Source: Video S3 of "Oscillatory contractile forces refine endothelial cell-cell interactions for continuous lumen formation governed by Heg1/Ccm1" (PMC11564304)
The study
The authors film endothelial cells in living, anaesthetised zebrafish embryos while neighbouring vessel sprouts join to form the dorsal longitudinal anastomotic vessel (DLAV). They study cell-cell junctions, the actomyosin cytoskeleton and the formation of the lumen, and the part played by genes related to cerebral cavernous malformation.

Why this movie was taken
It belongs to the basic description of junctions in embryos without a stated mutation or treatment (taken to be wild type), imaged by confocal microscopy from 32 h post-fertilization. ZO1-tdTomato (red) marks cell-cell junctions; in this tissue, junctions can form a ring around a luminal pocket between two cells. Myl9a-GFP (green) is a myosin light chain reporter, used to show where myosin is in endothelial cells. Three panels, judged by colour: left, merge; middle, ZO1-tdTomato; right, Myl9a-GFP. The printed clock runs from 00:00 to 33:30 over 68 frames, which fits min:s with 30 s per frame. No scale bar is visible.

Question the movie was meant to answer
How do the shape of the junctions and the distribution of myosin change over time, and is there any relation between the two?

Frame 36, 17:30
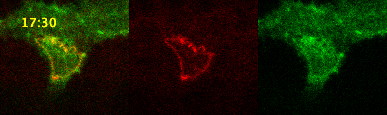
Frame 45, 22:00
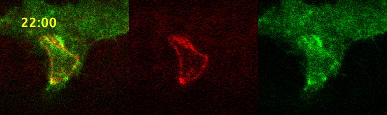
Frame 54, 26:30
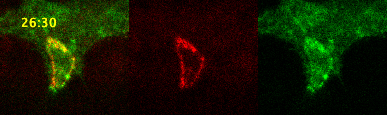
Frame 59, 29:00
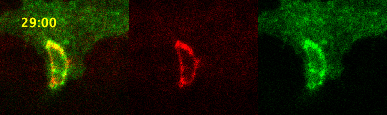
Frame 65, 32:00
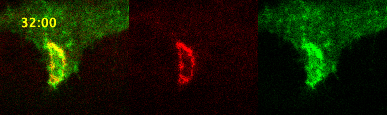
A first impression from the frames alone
Part of the apparent contraction could be the contact patch turning edge-on. Seen: width falls far more than length, the side beneath the lobe hardly moves, ZO1 brightens along the shorter contour with roughly conserved summed signal (earlier note), and Myl9a rises in the enclosed area. Inference: a contact rotating or wrapping around the stalk would give all four in a flat projection, without strong junction shortening. Against this as a full explanation, ZO1 spurs disappear, the vessel-facing edge is remodelled, and the ring also loses length after 29:00. It matters because the clearest link between myosin and shortening rests on projected length.

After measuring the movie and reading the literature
Narrowing junction ring: tilt or contraction still open
In one ring of junctions between two vessel cells, width falls by more than half while length barely changes; a fixed-axis turn edge-on fits the late part poorly, but this flat movie cannot rule out a partial turn earlier on.

The deciding test, true length, area and tilt in the z-stacks, cannot be run here. Everything below concerns one ring in one flat movie (n = 1).

When two sprouts meet, the cells share a contact bordered by a ring of junctions. Between 17:30 and 32:00 this ring closes from a wide triangle to a slender half-moon. The first reader asked whether it partly turns edge-on instead of contracting.

The basic measurements hold. The sides approach from 27 to 12 px while the vertical extent goes 49, 53, 48 px. The change is nearly a compression along one axis. Summed ZO1 is conserved, and mean Myl9a rises from 97 to 154. The proposed hinge is only partial: the upper-left end moves about 10 px.

Conserved ZO1 does not choose, because contraction with retained protein predicts it too. I therefore compressed the early ring computationally as a tilt would. The model raised side-junction density to 735-783 at most; the real sides reached 1047. The ring also lengthens slightly and later shortens, which a turn about a fixed near-vertical axis cannot do. Its right edge withdraws from a cell margin that stays in place until frame 62, leaving fibres and a ZO1 spur. That this is retraction is inference, and so is any causal role for myosin.

Several measurements go the other way. From frames 36-39 to 54-57, ZO1 summed across each row is unchanged (0.96, 0.89-1.03), as tilt predicts, and side density exceeds the model by only 11-13%. The later rise of row-summed ZO1 (1.27-fold) and of stalk Myl9a (33%) starts from a low baseline: in the wide ring, ZO1 had reached 1370 against 1454-1493 at the end, and Myl9a was already about as high. These rises are weak evidence. At 12 px width, blur also makes side density less certain. Wrapping and moving axes were not modelled.

Elsewhere, 0 of 4 opened movies repeat the pattern. The S10 lookalike loses about 40% of its Cdh5 signal; S14 shows only that a ring's appearance depends on view.

The paper uses this movie as Fig. 1H to illustrate straightening and stops at 24:00. It flattens stacks by maximum or sum projection, and a keyword search found no tilt correction. Projection error itself is well known (PMC8254216).

Conclusion: real contraction, the paper's own reading, remains most likely (about 60%); fixed-axis tilt alone is unlikely (about 5%); a mixture (about 31%) stays open, mainly for the first ten minutes. Only the original stacks can settle it.

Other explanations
A. Pure rigid tilt about a fixed near-vertical axis for the whole interval: about 5%. For: points a-d above. Against: side density above the model, late loss of length, early 8-10% elongation (such a tilt cannot lengthen its axis), moving upper-left end. If the movie is a maximum projection, the model's ZO1 sum falls to about 0.42-0.58 of the start, against about 1.1 observed; this argument lapses for a sum projection.
B. Mixed: tilt or wrapping gives a quarter or more of the width loss, mainly in fr 36-57, followed by real contraction: about 31%. For: points b-d; S14 shows that ring appearance depends strongly on view. Against: ring edge withdraws from a steady outer margin until fr 62. Rotation itself is not seen.
C. Segmentation, blur, bleaching or drift: about 4%. The sums do not fall and the width change is large, but near 12 px the two sides blur together, which makes the late densities less certain.
D. Conserved ZO1 as evidence for tilt: not diagnostic; contraction with retained protein predicts it too.

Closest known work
Nearest: PMC11564304 (opened), same movie, read as myosin-driven junctional constriction. What is left as new is only an untested caveat for one ring.
PMC8254216, DeProj (opened, passages): projected area of a surface tilted by theta errs by 1-cos(theta), with correction; the same rival mechanism in epithelial sheets, so the caveat is known in general.
PMC11550478 (opened, passages): same group; Myl9a hotspots with local straightening or constriction, constriction of a whole apical compartment, and rings turning into patches with sustained Myl9a (1/15 wild-type cells); also maximum or sum projections.
PMC8380458 (opened, passages): in about 34% of cases in rasip1 mutants the ring keeps elongating along the vessel but collapses laterally; similar shape, mutant, read as real.
PMC6291457 (opened, passages): Drosophila amnioserosa shortens junctions by removal at constant straightness; here ZO1 is retained.
PMC11392406 (opened, passages): 3D reconstruction of zebrafish aortic endothelial contours; a possible method.
PMC6119192 (abstract only): junction-based lamellipodia; not ring narrowing.

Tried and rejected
Polar shortest-path contour cut the ring's corners; replaced by a filled mask. First tilt simulation amplified the noise floor and leaked; redone with fitted local background and exact resampling. Solidity (0.85 to 0.93) is biased by blur in thin shapes and was not relied on. Background noise skew does not tell maximum from sum projection. A 16% early rise in ring-relative bands was not confirmed in a fixed window. My earlier wording 'pure tilt is rejected' was withdrawn: the row-sum and Myl9a rises start from a low baseline and nearly return to values seen while the ring was wide. Searches for tilt mistaken for constriction gave nothing specific.

